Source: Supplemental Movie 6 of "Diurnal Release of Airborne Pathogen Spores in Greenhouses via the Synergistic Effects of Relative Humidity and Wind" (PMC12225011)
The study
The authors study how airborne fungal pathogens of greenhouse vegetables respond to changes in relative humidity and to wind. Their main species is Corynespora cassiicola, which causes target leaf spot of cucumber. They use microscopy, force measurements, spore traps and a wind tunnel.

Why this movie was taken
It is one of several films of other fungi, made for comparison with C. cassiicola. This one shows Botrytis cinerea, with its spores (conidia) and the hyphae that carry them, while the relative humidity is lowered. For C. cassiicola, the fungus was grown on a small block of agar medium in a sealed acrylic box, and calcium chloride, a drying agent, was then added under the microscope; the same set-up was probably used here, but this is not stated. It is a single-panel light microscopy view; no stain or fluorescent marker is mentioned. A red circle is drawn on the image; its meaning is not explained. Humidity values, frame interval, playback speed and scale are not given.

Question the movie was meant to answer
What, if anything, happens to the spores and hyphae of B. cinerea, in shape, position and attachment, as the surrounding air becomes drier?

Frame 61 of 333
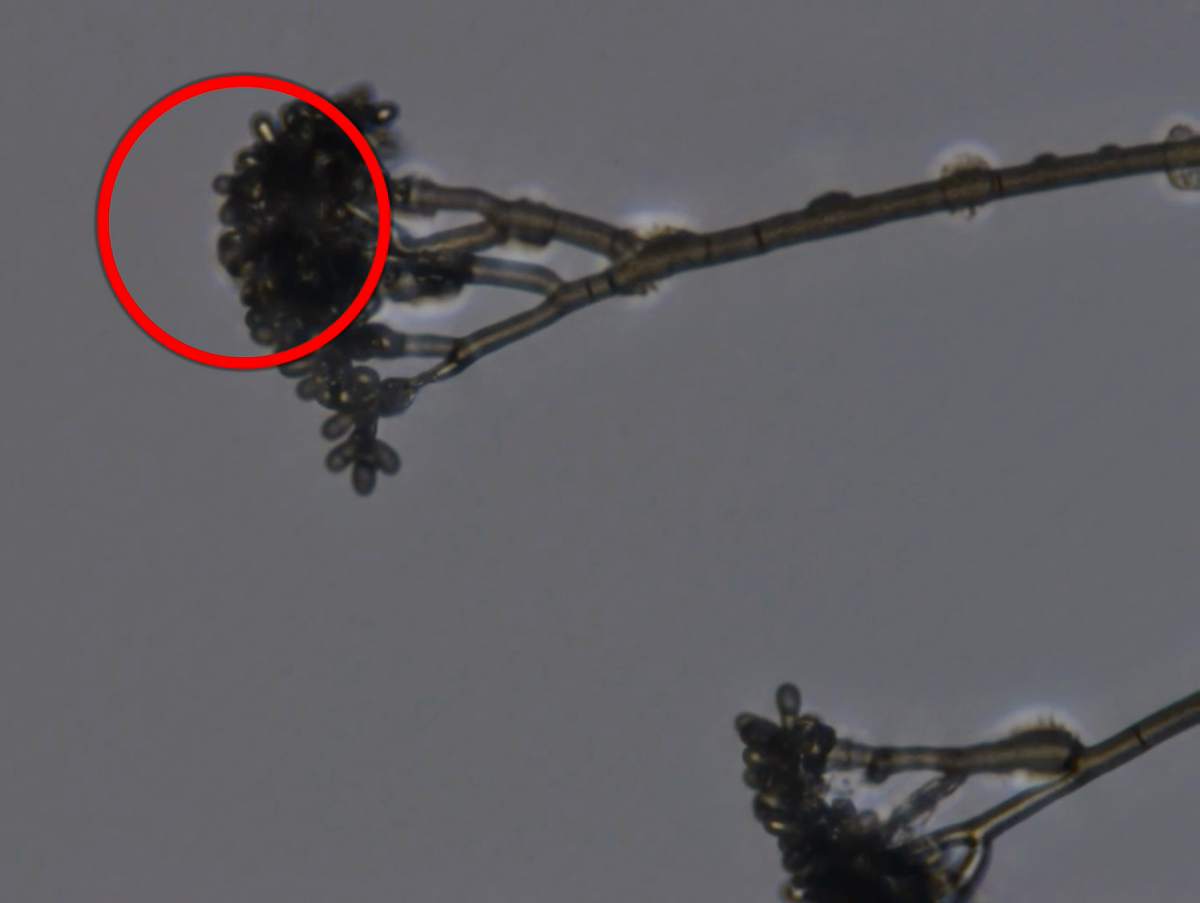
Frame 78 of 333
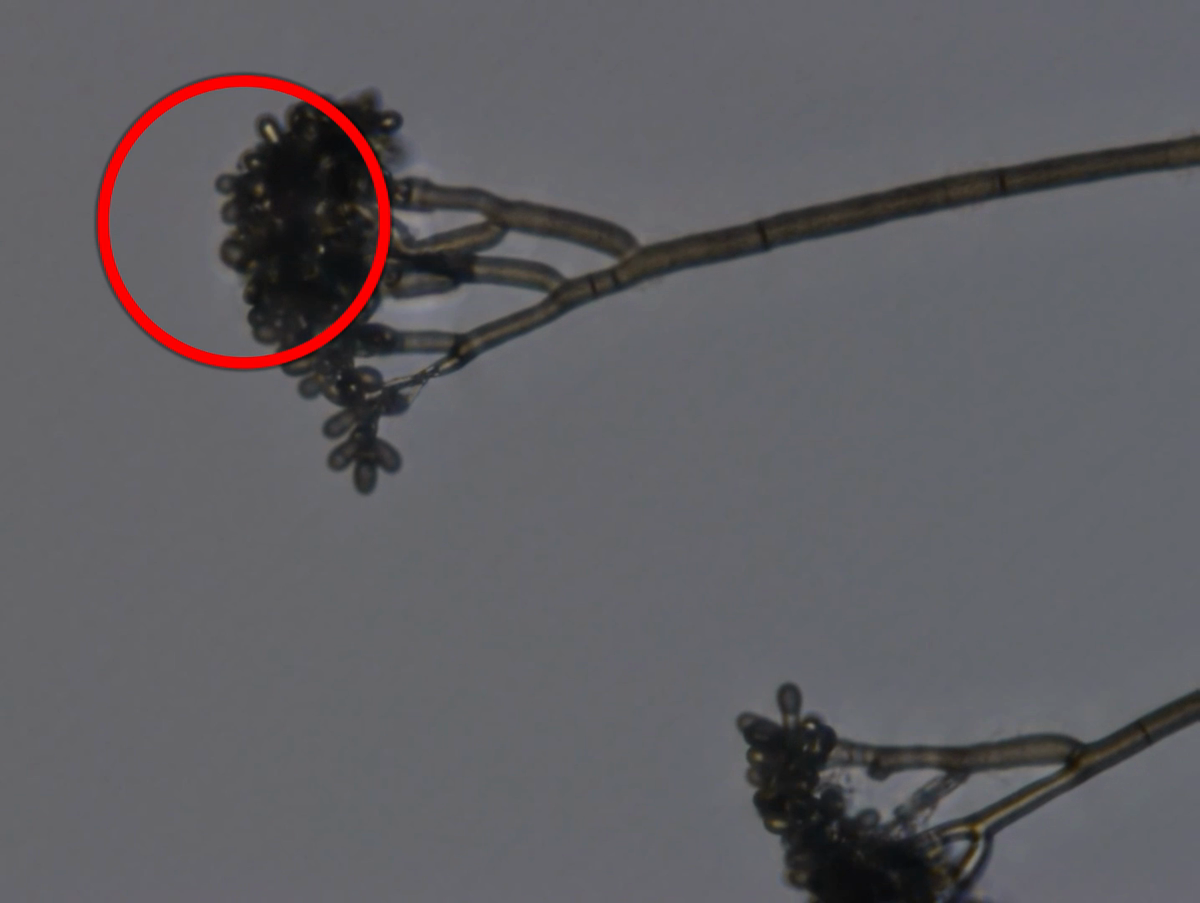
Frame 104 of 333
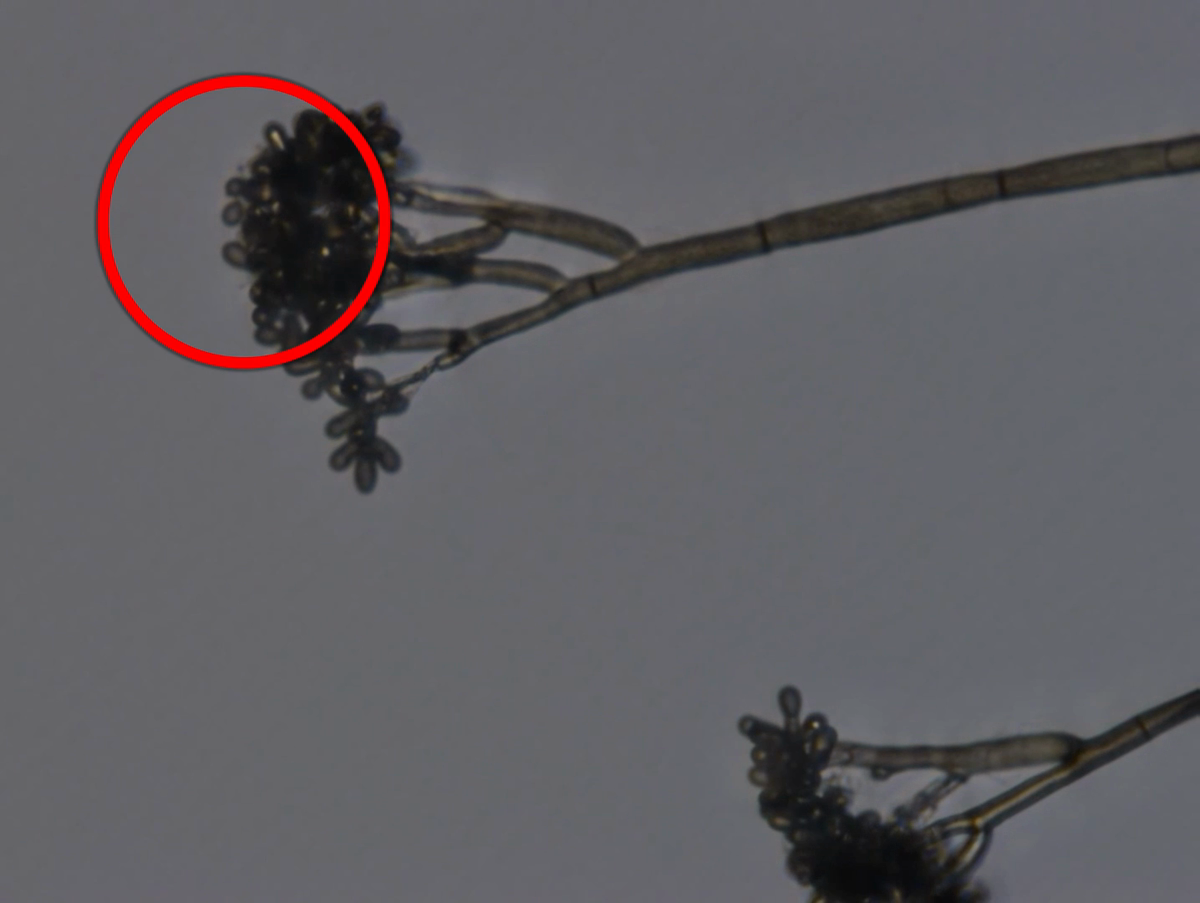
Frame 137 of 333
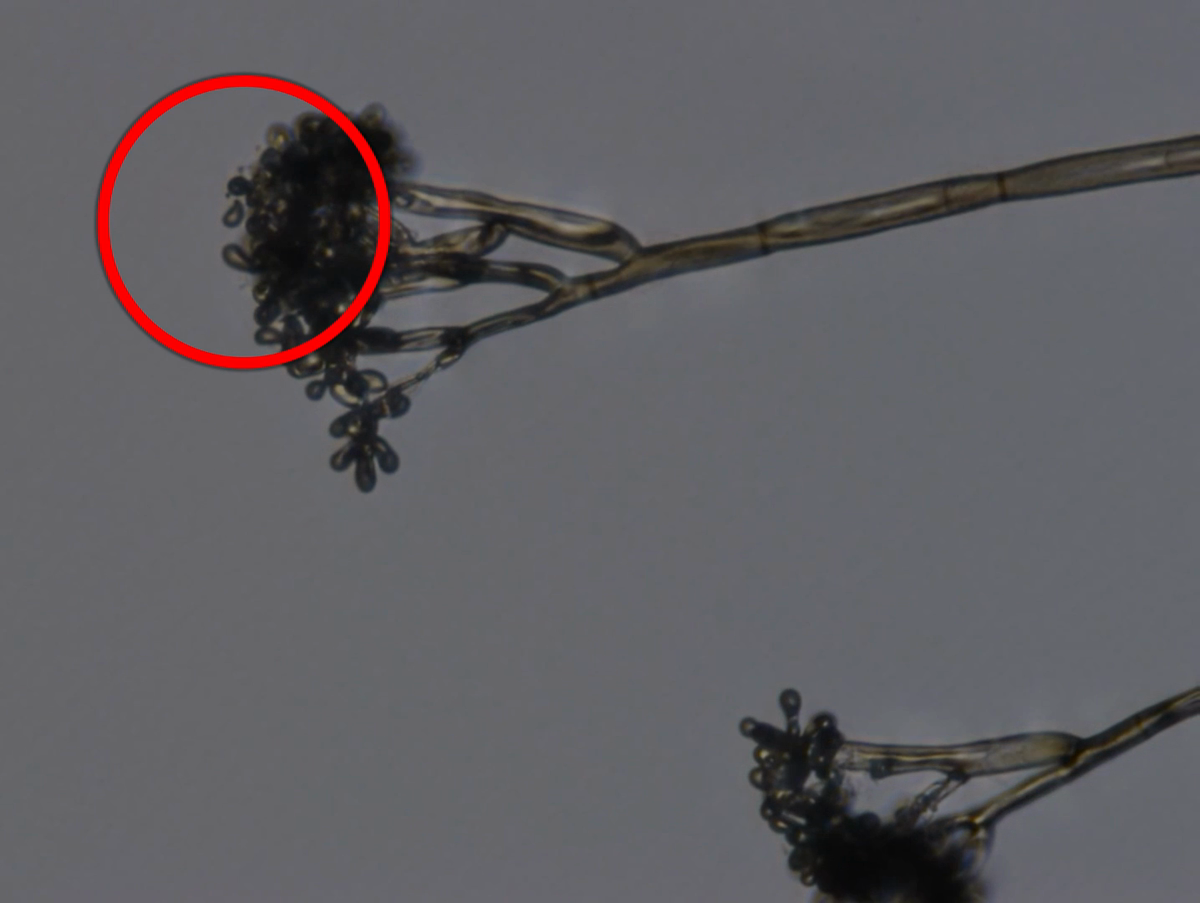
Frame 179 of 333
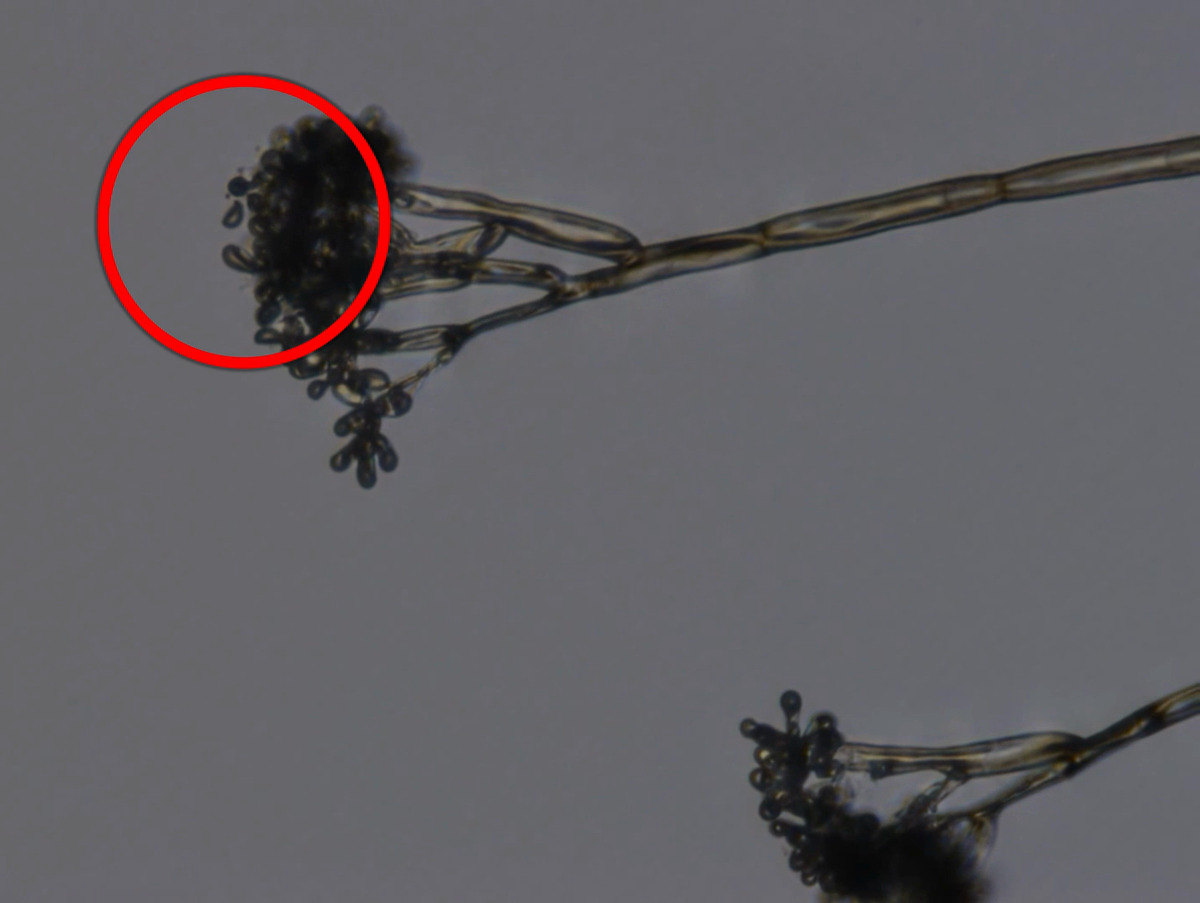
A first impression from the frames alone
Heads may tilt in depth as their carriers flatten. Seen: conidia at the upper rear of the main head are fairly sharp at frame 104 but blurred from about frame 124. Edge spores at the front of the same head gain crisp outlines, and a bright conidium at its top loses its glint. The second head also becomes fuzzier along its lower side. A focus change over the whole field would not easily sharpen one side of a head while blurring the other. Inference: unequal collapse of several branches may rotate or tip the head out of plane, a motion that side-on tracking of stalk angles would miss. It could be a hidden form of the drying movement sought here.

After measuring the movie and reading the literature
Focus shifts mimic tipping of spore heads
Parts of two drying grey-mould spore heads blur while other parts sharpen, but much of this comes in steps shared with their stalks, as a focus shift would give; the top of one head also blurs between those steps, and the film cannot show whether that head really tips.

As grey mould dries, its branched carriers lose their droplets and crease. The first reader saw part of each spore head blur while another part sharpened, and suggested that uneven collapse tips the heads in depth. The single-plane film has no fixed focus mark, so tilt cannot be measured directly, and a colour-based test of depth gave mixed signs.

The blur is real. The main head's top and rear lose sharpness while its front gains; the second head's lower right softens while its upper part sharpens. Close views show a glinting top conidium spreading into a pale disc.

The argument that a focus change could not do this fails. A thick head has parts above and below the plane of focus, so shifting the plane sharpens some and blurs others (established knowledge). The stalks change too. Seven clean regions on two separate conidiophores follow one pattern in six of six windows, reversed in one of them, with |r| of 0.88-0.99. At frames 134-135 all seven step together. One later step, at 207-214, comes with at most 0.3 px of sideways movement. Shared focal-plane shifts are the simplest account; whether the operator or the agar block moved is untested.

Movie S5, Alternaria, shows two pairs of field-wide sharpness loss and recovery, at frames 111-115 and 179-185. Hyphae change appearance together near frame 180, so focus adjustment probably occurred there as well; the first pair was not inspected.

Checking my own work changed the conclusion. The first box on the main head's top included the drawn red circle. With it masked, the top and rear still lose 16.6 and 11.6 (log x100) in frames 122-133, when the other seven regions change by 4 or less. The top also falls by 18.3 at 104-110, before the first shared step. Focus shifts alone do not explain that. The head's larger sideways motion came before frame 106, so slight depth movement is possible, but shrinking spores that lose their glint would give the same signal. Fine tile maps also agree poorly between events.

The paper describes spores rotating at their attachments and slight deformation, without head tilt in the passages read; Figure 2J shows two stills. Searches found no such report. What remains is a largely field-wide focus effect, about 85% likely to contribute, and a local residue in one of two heads whose cause is open.

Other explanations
- Main head tips or part of it moves in depth, as a real addition to the focus steps (about 30%). For: blur continues in the lull; the head moved before frame 106, its rear top (+3.2,+5.3 px at 80-92) more than its front (+2.6,+0.8). Against: sideways motion of the main head was about 1 px or less per window in 106-143; collapse as its cause is untested.
- Tilting as the sole cause in both heads (about 3%). Against: both stalks and both heads step together; pattern recurs and reverses.
- Conidia shrinking or losing their glint alters edge contrast without depth change. About 45% as the main source of the main head's residual. For: spores and carriers deform at this time. Against: the bright top conidium looks defocused.
- Whole specimen moves in depth as agar dries. Also field-wide, so not separable from refocusing (about 20% as source of the steps). Against: abrupt, and one reverses.
- Second head lower right moves locally. It shifted +4.9,-6.1 px over 106-143 and changed at 222-228 by -8.3 when the main stalk did not (-0.2). Possible.
- Compression or repeated frames: unlikely. Background differences stay steady through the steps.

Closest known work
- PMC12225011 (opened), nearest: same film; reports spores rotating at their attachment and slight deformation. Left over: the shared focus steps and the unexplained extra blur at the main head's top and rear.
- PMC11207035 (opened, passages): Botrytis aerosols in grape greenhouses; no drying movement of conidiophores in the passages read.
- PMC5777488 (not opened, search result only): humidity-driven movement in moss capsules; different organism and structure.

Searches returned no paper on Botrytis heads tilting in depth. From memory, unchecked: older work describes Botrytis conidiophores twisting as humidity changes.

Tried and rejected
- First top and rear boxes: contaminated by the red circle; replaced in a check.
- Red/blue sharpness: mixed signs, no support; an earlier attempt read an empty file.
- Background specks or texture: none usable.
- First principal component 94%: shared trend, and included the bad box; not used.
- Frames 265-274: all 9 regions dip and then recover, a different pattern; perhaps defocus or vibration.
- Tile maps: poor agreement, counted against.
- Four-movie run gave no output; repeated for S5 only.

